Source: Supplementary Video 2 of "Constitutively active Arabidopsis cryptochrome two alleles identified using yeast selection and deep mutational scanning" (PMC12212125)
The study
The authors change single amino acids in CRY2, a plant blue light receptor, and test how each change affects its interaction with the partner protein CIB1 and with itself, in yeast, in mammalian cells and in vitro.

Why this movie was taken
It compares CRY2 versions in living HEK293T cells. Grey signal is CRY2PHR-mCherry (the CRY2 photolyase homology region). Cells also express CIBN-pmEGFP, a CIB1 fragment anchored at the plasma membrane, not shown as a separate channel. Seven panels: top, WT (wild type), W374A, M378R; bottom, D393S, D393A, S401F, P405L. Blue light is given at the start and every 15 s. The clock runs from 00:00 to 01:00 (min:s). Spinning disc confocal; no scale bar visible.

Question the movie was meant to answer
Where in the cell is each CRY2 version at the start, and does its distribution change during blue light exposure?

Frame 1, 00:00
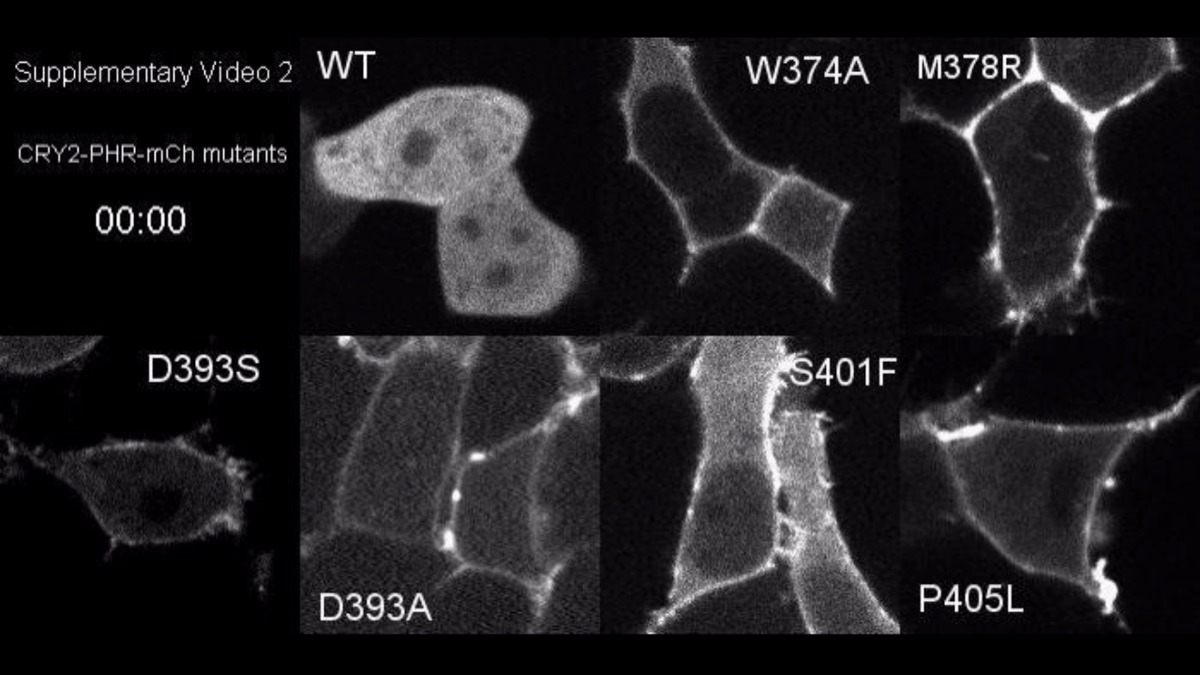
The CRY2 photolyase homology region is a light-gated binding module. Its flavin (FAD) absorbs blue light and is photoreduced, and from other work the resulting conformational change lets CRY2 bind CIB1 and self-associate. Here the CIB1 fragment CIBN sits on the inner face of the HEK293T plasma membrane, so CRY2PHR-mCherry should stay free in the dark and be captured at the cell edge within seconds of blue light. mCherry reports only where CRY2 is; edge enrichment is the readout for CIBN binding. The substitutions test which residues hold CRY2 off in the dark; W374 belongs to the tryptophan electron-transfer chain and D393 lies beside the flavin. In other work W374A is constitutively active in plants although its photoreduction is only partial, and D393A loses photoreduction (PMC7782693).

At time zero, wild-type CRY2 is unbound: it fills cytoplasm and nucleus almost evenly, with no rim, the nuclei only slightly dimmer and darkest in rounded areas, some probably nucleoli. All six variants already outline the plasma membrane, strongly in M378R and with a larger interior pool in D393S, S401F and the smaller W374A cell. That pool may be unbound CRY2 exceeding the available CIBN, whose level is not shown. Bright spots at D393A contacts may be apposed or folded membranes, but clusters are also possible, since this variant already carries large bodies at the start of the study's separate clustering movie. The variants probably bind CIBN without light, though the first pulse coincides with this frame, so very fast recruitment is not excluded.

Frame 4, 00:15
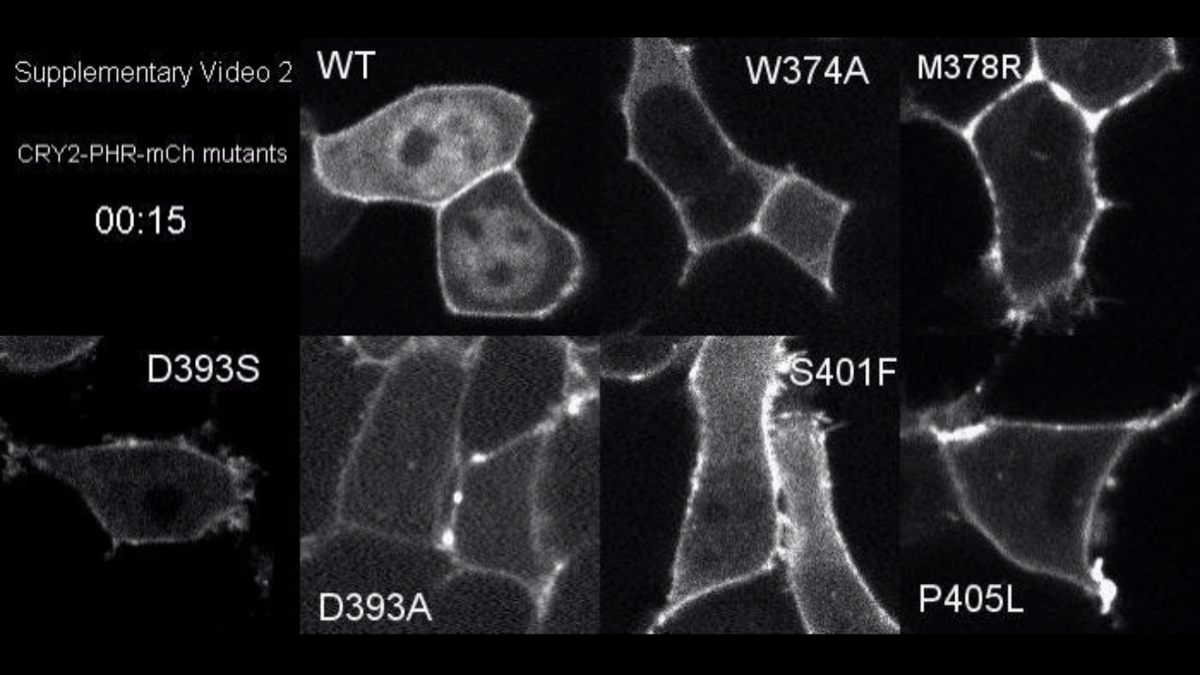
Wild-type CRY2 has switched to its CIBN-binding state: within 15 s of the first pulse, both cells gain a continuous plasma-membrane rim, brightest along their shared contact, where two membranes lie together. The protein comes mainly from the cytoplasm, which loses about 60% of its signal in the lower cell and nearly 40% in the upper, perhaps because the upper cell's CRY2 exceeds the available CIBN. The nuclei now stand out because they lose only a few percent. Cytosolic CRY2 can diffuse to the membrane in seconds, whereas nuclear CRY2 must first cross the pores, probably slowly for a fusion of about 80 kDa. The larger dark areas now lie clearly inside the nuclei, supporting nucleoli. No obvious wild-type clusters appear.

Two variants also respond, more weakly. S401F cytoplasm drops by about a fifth to a quarter while its probable nucleus drops by only about a tenth, so the nucleus contrasts less and dark, nucleolus-like areas emerge. Part of the P405L cytoplasm drops by about 15% as its upper edge brightens by about a tenth. This resembles the wild-type pattern and probably means that a light-dependent fraction adds to protein already on the membrane, although the S401F rim does not clearly brighten and a small focus or shape change could contribute. W374A, M378R and D393A stay within a few percent, and D393S shows no consistent loss. Since the wild type had no rim at time zero, the variants' initial rims more likely reflect binding before the pulse, unless they respond much faster or were exposed to stray light.

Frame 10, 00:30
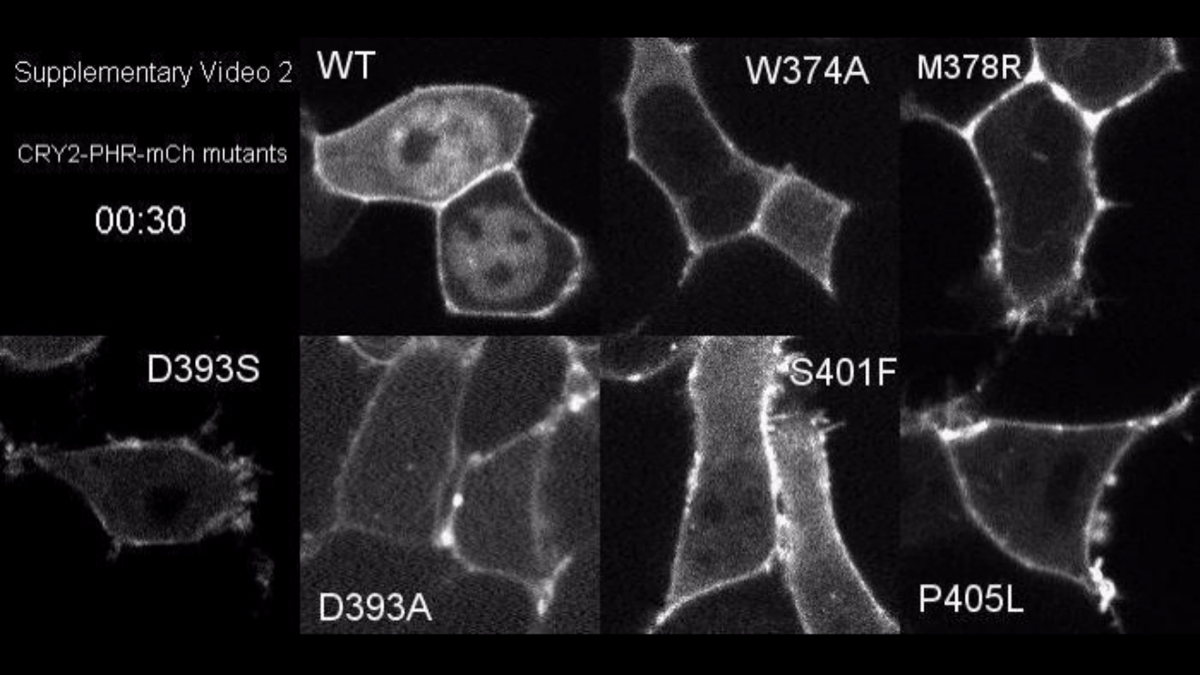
Wild-type CRY2 is now in a slower, smaller phase of recruitment: most of the capture came after the first pulse, and the second adds only a little. In the lower cell the cytoplasm darkens further, to about a third of its starting signal, against a still-bright rim, so its nucleus, with dark probable nucleoli, stands out more sharply. This fits a largely emptied cytosolic pool, with the remaining CRY2 held back by slow nuclear export. The upper cell's cytoplasm also falls a little but keeps more than half of its starting signal after two pulses, which favours limited CIBN sites there over slow diffusion, though incomplete photoactivation could look similar.

The variants now add little: the cytoplasmic losses of S401F and P405L after the first pulse do not continue, which argues against steady bleaching, and D393S keeps its interior pool. Their membranes keep moving. In D393A one of three bright contact spots fades sharply while the other two persist, and rounded protrusions brighten along the P405L edge. In S401F the free end of one cell begins to draw back and the gaps between it and its neighbour narrow. These changes are probably local membrane movement rather than new CIBN binding, although loss of a cluster from the D393A contact is not excluded.

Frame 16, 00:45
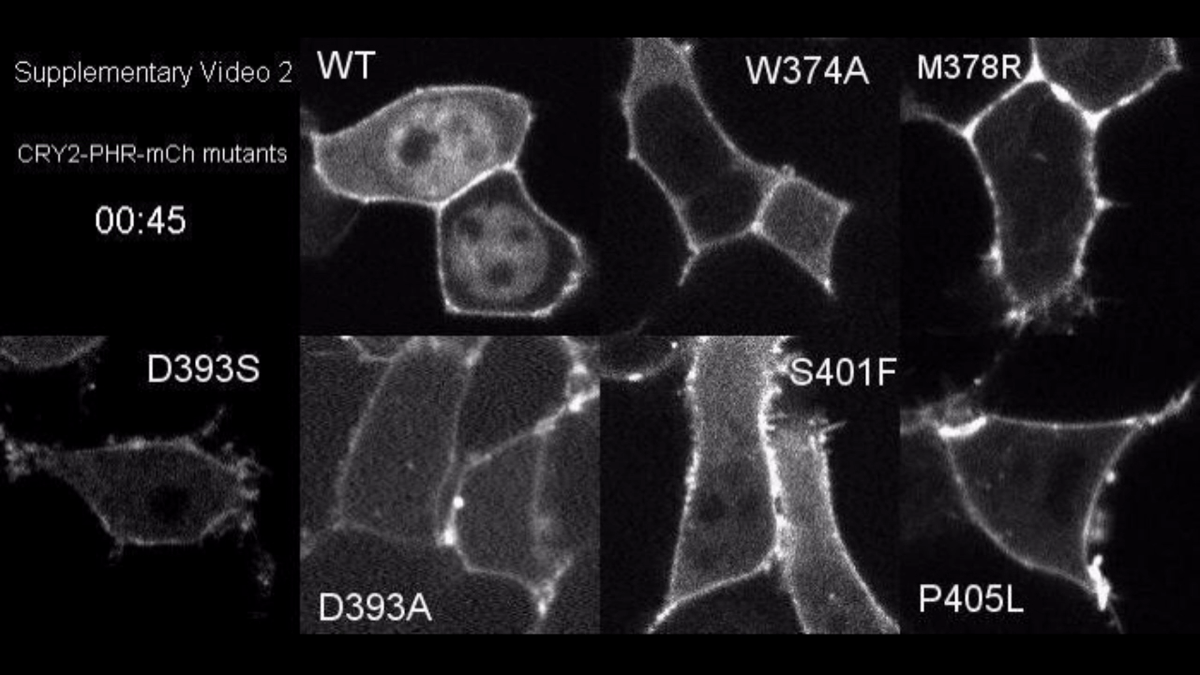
Wild-type CRY2 is close to a plateau: the third pulse adds no clear recruitment in the lower cell and removes only a few percent more from the upper cell's cytoplasm. Both cells keep a continuous membrane rim, the lower cell's cytoplasm stays depleted around its brighter nucleus, and the upper cell keeps about half of its starting cytoplasmic signal. In other mammalian cells, CRY2 recruitment takes less than 10 s but dissociation about 5 min (PMC5309899), so 15 s gaps should cost little bound protein. If incomplete photoactivation were the main limit in the upper cell, another pulse should have moved more CRY2, so limited CIBN now looks more likely, though CIBN itself is not shown. The lower nucleus has not visibly emptied, which fits slow export.

The six variants hold their distributions, with S401F and D393S still keeping interior pools. In P405L, the bright band at one corner and the folds along the opposite edge reshape while the cell shifts slightly, and in S401F the free end of one cell continues to draw back, so membrane and cell movement are likelier causes than fresh CIBN binding.

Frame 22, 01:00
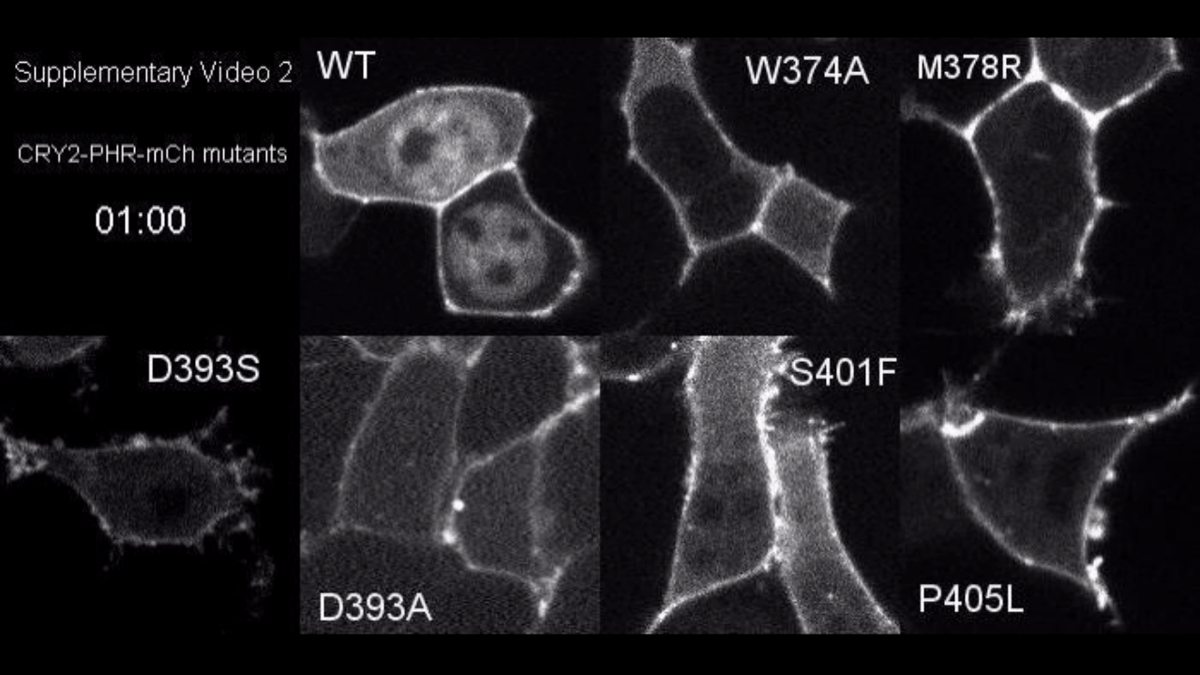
Wild-type CRY2 has reached its plateau. The fourth pulse adds no clear recruitment, with both rims continuous, cytoplasmic signal settled at about half of its starting level in the upper cell and a third in the lower, and the lower nucleus still brighter than its depleted cytoplasm. The nuclei have kept more than 90% of their signal through a minute of pulses, so nuclear export is much slower than cytosolic capture, or something retains CRY2 there.

The variants again keep their interior pools. In W374A the smaller cell is well filled while much of its larger neighbour is dark, partly because a probable nucleus fills much of that section, but the neighbour's cytoplasm beyond it is as bright. The contrast therefore says little about binding strength.

In P405L the corner band curls more tightly and the rounded protrusions along the opposite edge brighten again, while the interior does not empty further. In D393S the ruffled tip of the cell's narrow process brightens, a thin protrusion from the body has lengthened since the start, and the ruffles at the opposite end thin out. These fit moving membrane that carries bound CRY2.

Overall, the wild type needs light to reach CIBN, whereas the variants probably bind some of it beforehand, with S401F and P405L adding a little after the first pulse; a pre-pulse image would settle that.

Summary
Blue light absorbed by its flavin switches CRY2 into a state that binds CIB1. Here the CIB1 fragment CIBN is anchored at the plasma membrane, so CRY2PHR-mCherry reports binding by moving to the cell edge. At 00:00, wild-type CRY2 is spread through cytoplasm and nucleus without a rim. By 00:15 it outlines both cells while the cytoplasm loses about 60% of its signal in the lower cell and nearly 40% in the upper. Recruitment adds little more at 00:30 and settles by 00:45 to 01:00, at about a third and a half of the starting cytoplasmic signal. The nuclei keep over 90% of theirs, probably because nuclear CRY2 must pass through pores before reaching CIBN. The upper cell keeps a large unbound pool, perhaps because CIBN is limiting.

All six variants already mark the plasma membrane at 00:00. W374A, M378R and D393A then hold their distribution, and D393S shows no consistent loss of interior signal. S401F cytoplasm falls by about a fifth to a quarter and part of the P405L cytoplasm by about 15%, both in the first 15 s only. Cells of W374A, D393S and S401F retain interior protein, so membrane binding coexists with a pool that is probably unbound. Membranes keep reshaping, especially in P405L, D393S and S401F.

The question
The movie answers clearly for the wild type: it is diffuse in cytoplasm and nucleus at 00:00, gains a membrane rim by 00:15, and changes little after 00:30. For the variants, it clearly shows membrane enrichment at 00:00 and no redistribution as large as the wild type's. The single early loss in S401F and P405L is larger in S401F cytoplasm than nucleus and does not continue, so steady bleaching does not explain it; a partial light response is likelier, with focus or shape change as an alternative. The study's clustering movie supports this: there S401F and P405L gain many clusters in light, whereas W374A, M378R, D393S and D393A begin clustered and gain none.

Whether the variants bind CIBN in darkness is answered only partly. The first pulse coincides with 00:00, no pre-pulse frame or CIBN-free control is shown, and each variant has only a few cells. Binding before illumination is the likeliest reading.

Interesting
First, variant cells lack the bright nuclei that wild-type cells show after recruitment; the probable nuclei in W374A and S401F look darker than the cytoplasm. Long capture at the membrane could empty nuclei, but in the clustering movie M378R and D393S nuclei are dark with no membrane rim visible, so self-association into complexes too large for the pores may suffice. Moderate confidence in the difference, low in the cause, since nuclei are unmarked. Test: a nuclear dye, dark-grown cells imaged before any blue light, and CIBN-free controls.

Second, the two wild-type cells differ in how much cytoplasmic signal remains at 00:15–01:00. This could reflect the CRY2-to-CIBN ratio. Moderate confidence. Test: measure both proteins per cell and vary CIBN expression.

Third, one of three bright contact spots in D393A fades between 00:15 and 00:30, and the P405L corner band curls while edge protrusions brighten. This is probably ordinary membrane movement that carries bound CRY2, though clusters in D393A or an effect of light are possible. Low confidence in any specific cause. Test: an independent membrane marker, with and without blue light, across many cells.

